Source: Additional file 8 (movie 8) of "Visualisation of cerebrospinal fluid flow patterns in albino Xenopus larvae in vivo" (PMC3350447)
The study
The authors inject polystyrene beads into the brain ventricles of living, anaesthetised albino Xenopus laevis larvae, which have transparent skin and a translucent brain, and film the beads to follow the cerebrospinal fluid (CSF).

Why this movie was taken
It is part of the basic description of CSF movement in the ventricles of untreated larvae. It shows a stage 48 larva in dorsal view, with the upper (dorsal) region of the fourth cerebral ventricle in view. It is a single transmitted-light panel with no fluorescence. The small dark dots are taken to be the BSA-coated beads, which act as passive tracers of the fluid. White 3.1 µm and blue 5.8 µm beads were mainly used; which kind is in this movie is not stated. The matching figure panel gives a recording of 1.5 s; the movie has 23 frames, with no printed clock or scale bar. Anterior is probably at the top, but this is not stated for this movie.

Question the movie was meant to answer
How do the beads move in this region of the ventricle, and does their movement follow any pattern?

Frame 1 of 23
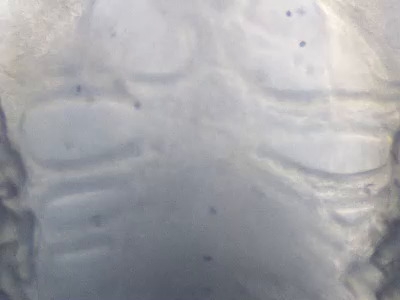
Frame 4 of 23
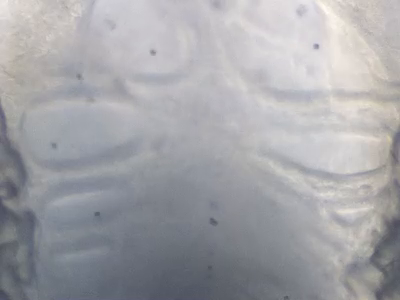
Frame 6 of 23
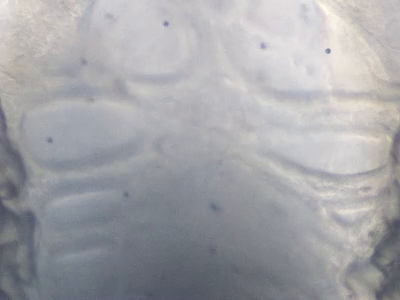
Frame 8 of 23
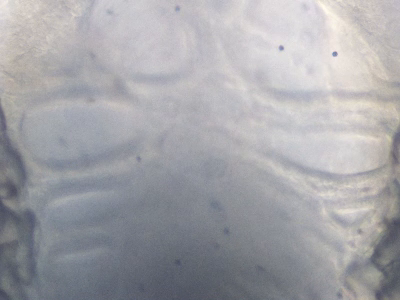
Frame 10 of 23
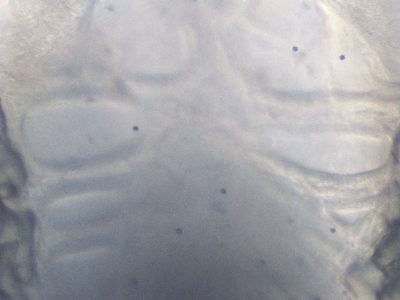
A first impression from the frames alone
Beads passing the same place many frames apart repeat the same speed and heading. Seen: three beads use the left lane, at frames 1-4, 14-17 and 22-23. By eye from the sheets, each takes similar-sized steps at similar points, long when crossing the fold and then shortening. Two beads also enter the right anterior pocket at nearly the same point about 14 frames apart (from frames 5 and 19), with similar first steps. Inference: speed here depends mainly on place and little on time, which is a more direct test of steady driving than comparing beads at different places. Steady, probably ciliary, drive fits. Caveat: passages spaced near a whole number of heartbeats would hide pulsatility.

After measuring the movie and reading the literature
Brain-fluid beads repeat speeds along some lanes
In one frog larva's hindbrain ventricle, three beads using the same narrow lane at different moments moved at nearly the same speed, as expected of the steady flow already described in frogs, but most other pairs of beads crossing the same spot in this top-down view did not match.

Cerebrospinal fluid in the dorsal hindbrain ventricle of this larva carries beads along curved lanes. The first reader noticed that beads using one lane at different times repeat one another, and took this as a sign of steady driving. Two tests that the idea needs, depth and heartbeat phase, cannot be run on this movie, and a third, the role of cilia, was not made.

In the left forward lane the repeat is there, in three of three passages. Two beads twelve frames apart agree to 4-16% over the fast stretch; a third, seen for two steps, is 7-12% slower than them. Two beads entering the right pocket agree to 6% in speed at three of four positions, but their headings differ by 20-29 degrees.

As a general rule it fails in the picture plane. Of ten bead pairs that share a spot, four match in speed within 25% and three in both speed and heading; chance gives 19% and 5%. On the midline one bead runs 1.3 to 3.3 times as fast as another on the same line. Across the other movies about half of nearby pairs match in speed, and in the ventral fourth-ventricle movie that is no better than chance.

Time does not explain the mismatches. They do not grow with the interval between passages here, in the aqueduct or in the third ventricle, and beads do not speed up and slow down together. That second test would usually catch a 15% pulse here but not a 5% one. Depth is the likeliest reason, but its only indicator, bead contrast, supports it in this movie and not in two others.

One artefact was missed: every testable bead takes a doubled step from frame 4 to 5, a skipped moment that falls inside the first lane passage. Similar skips occur in two other movies. The tissue also shakes every 3.75-4 frames; the passages do not share one phase of it. An apparent pulse in the aqueduct movie shrank to about the size tissue motion predicts, though a small real one is not excluded.

The movie fits nearly steady flow; it cannot show what drives it. In Xenopus tropicalis, removing the heart left flow unchanged, no fourth-ventricle pulse was seen, and stopping cilia stopped flow (PMC7731788). The source paper calls the flow 'stable' but plots no speeds. What remains new is a small comparison of five beads in one larva.

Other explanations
1. Pulsatile flow sampled at whole heartbeats. Against: whole tracks show no common modulation, independent of passage spacing; passages are not at whole cycles of the visible tissue oscillation. For: below about 10% it would often be missed here. About 0.1 for modulation above 10%.
2. Unsteady flow explains M1/M2 and other mismatches. For: M1 and M2 are about 6 frames apart and depth was not measured. Against: no common speed change; difference does not grow with lag in any of S8, S6, S2. About 0.12.
3. The lane match is chance or just smooth variation in space. For: 3 lane beads and 2 pocket beads only; only 3 of 10 pairs match fully; 25% speed agreement occurs in 19% of distant pairs; S9 is no better than chance in speed. Against: agreement at successive positions along the lane and both-match 3/10 against 5% by chance. About 0.2.
4. Whole-preparation shake: real but small; bead oscillation in S9 (0.24-0.30 px per frame) and S6 (0.07) is about what tissue displacement predicts (a check and arithmetic). It does not make the repeat.
5. Mis-linked tracks: possible for fast beads, where automatic tracking failed; may explain some mismatches, unlikely for L1, L2, R1, M1, M2.
6. Duplicated or looped frames: against, since L1, L2 and L3 differ in offset, contrast and origin.

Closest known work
Nearest: PMC7731788 (opened), Xenopus tropicalis by OCT: no pulsatile flow detected in the ventricles up to stage 46, heart removal at stage 46 left flow speed and polarity unchanged including anterior and posterior fourth ventricle, nickel stopped cilia and flow; at stage 49 only weak pulsation near the hypothalamus. Same: non-pulsatile fourth-ventricle flow, tested causally. Differs: species, sagittal view, no bead-by-bead repeat comparison in the passages read. Left as new here: only that small comparison in one X. laevis larva.
PMC6470164 (opened in passages): five flow fields, velocity maps averaged over 1000 frames; flow fields lost or reduced when cilia are disabled. Repeat passages not seen in the passages read.
PMC3848805 (opened in passages): X. laevis stage 46 fourth-ventricle bead tracking; foxj1 loss impairs flow. Tests cilia, not steadiness.
PMC4915066 (opened in passages): zebrafish CSF movement partly heartbeat-dependent; cites Miskevich 2010 (not opened) for heartbeat dependence of early Xenopus CSF movement. The opposing precedent.
PMC3350447 (source, opened): pattern only.

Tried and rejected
S6 common-mode signal at 6.5 frames (0.114) looked like a pulse; with the skipped step removed it fell to 0.041 relative (0.07 px per frame) at 6.75 frames, the tissue period there and about the size tissue motion predicts. It remained above the shuffle threshold (p below 0.01), so a small true flow pulse is neither shown nor excluded. S9 bead oscillation at 3.75-4 frames was significant in x and y but at tissue period and size, and not along the flow (p=0.07-0.11). The doubled 4-5 step as a heartbeat surge: rejected as a single two-fold event in all tracks, with similar single skips in S9 and S6. The a check revisit table weighted one slow pair (R1/T1, 43 of 70 step pairs), counted one bead's two fragments (W0/W1) as a pair and left the S9 skip uncorrected; replaced by a check. The a check S9 pulsation value was driven by the skip; replaced by a check. S2's common-mode value was borderline (0.016 against 0.016, p=0.07). Contrast as a depth proxy worked in S8 but not S6 or S2.

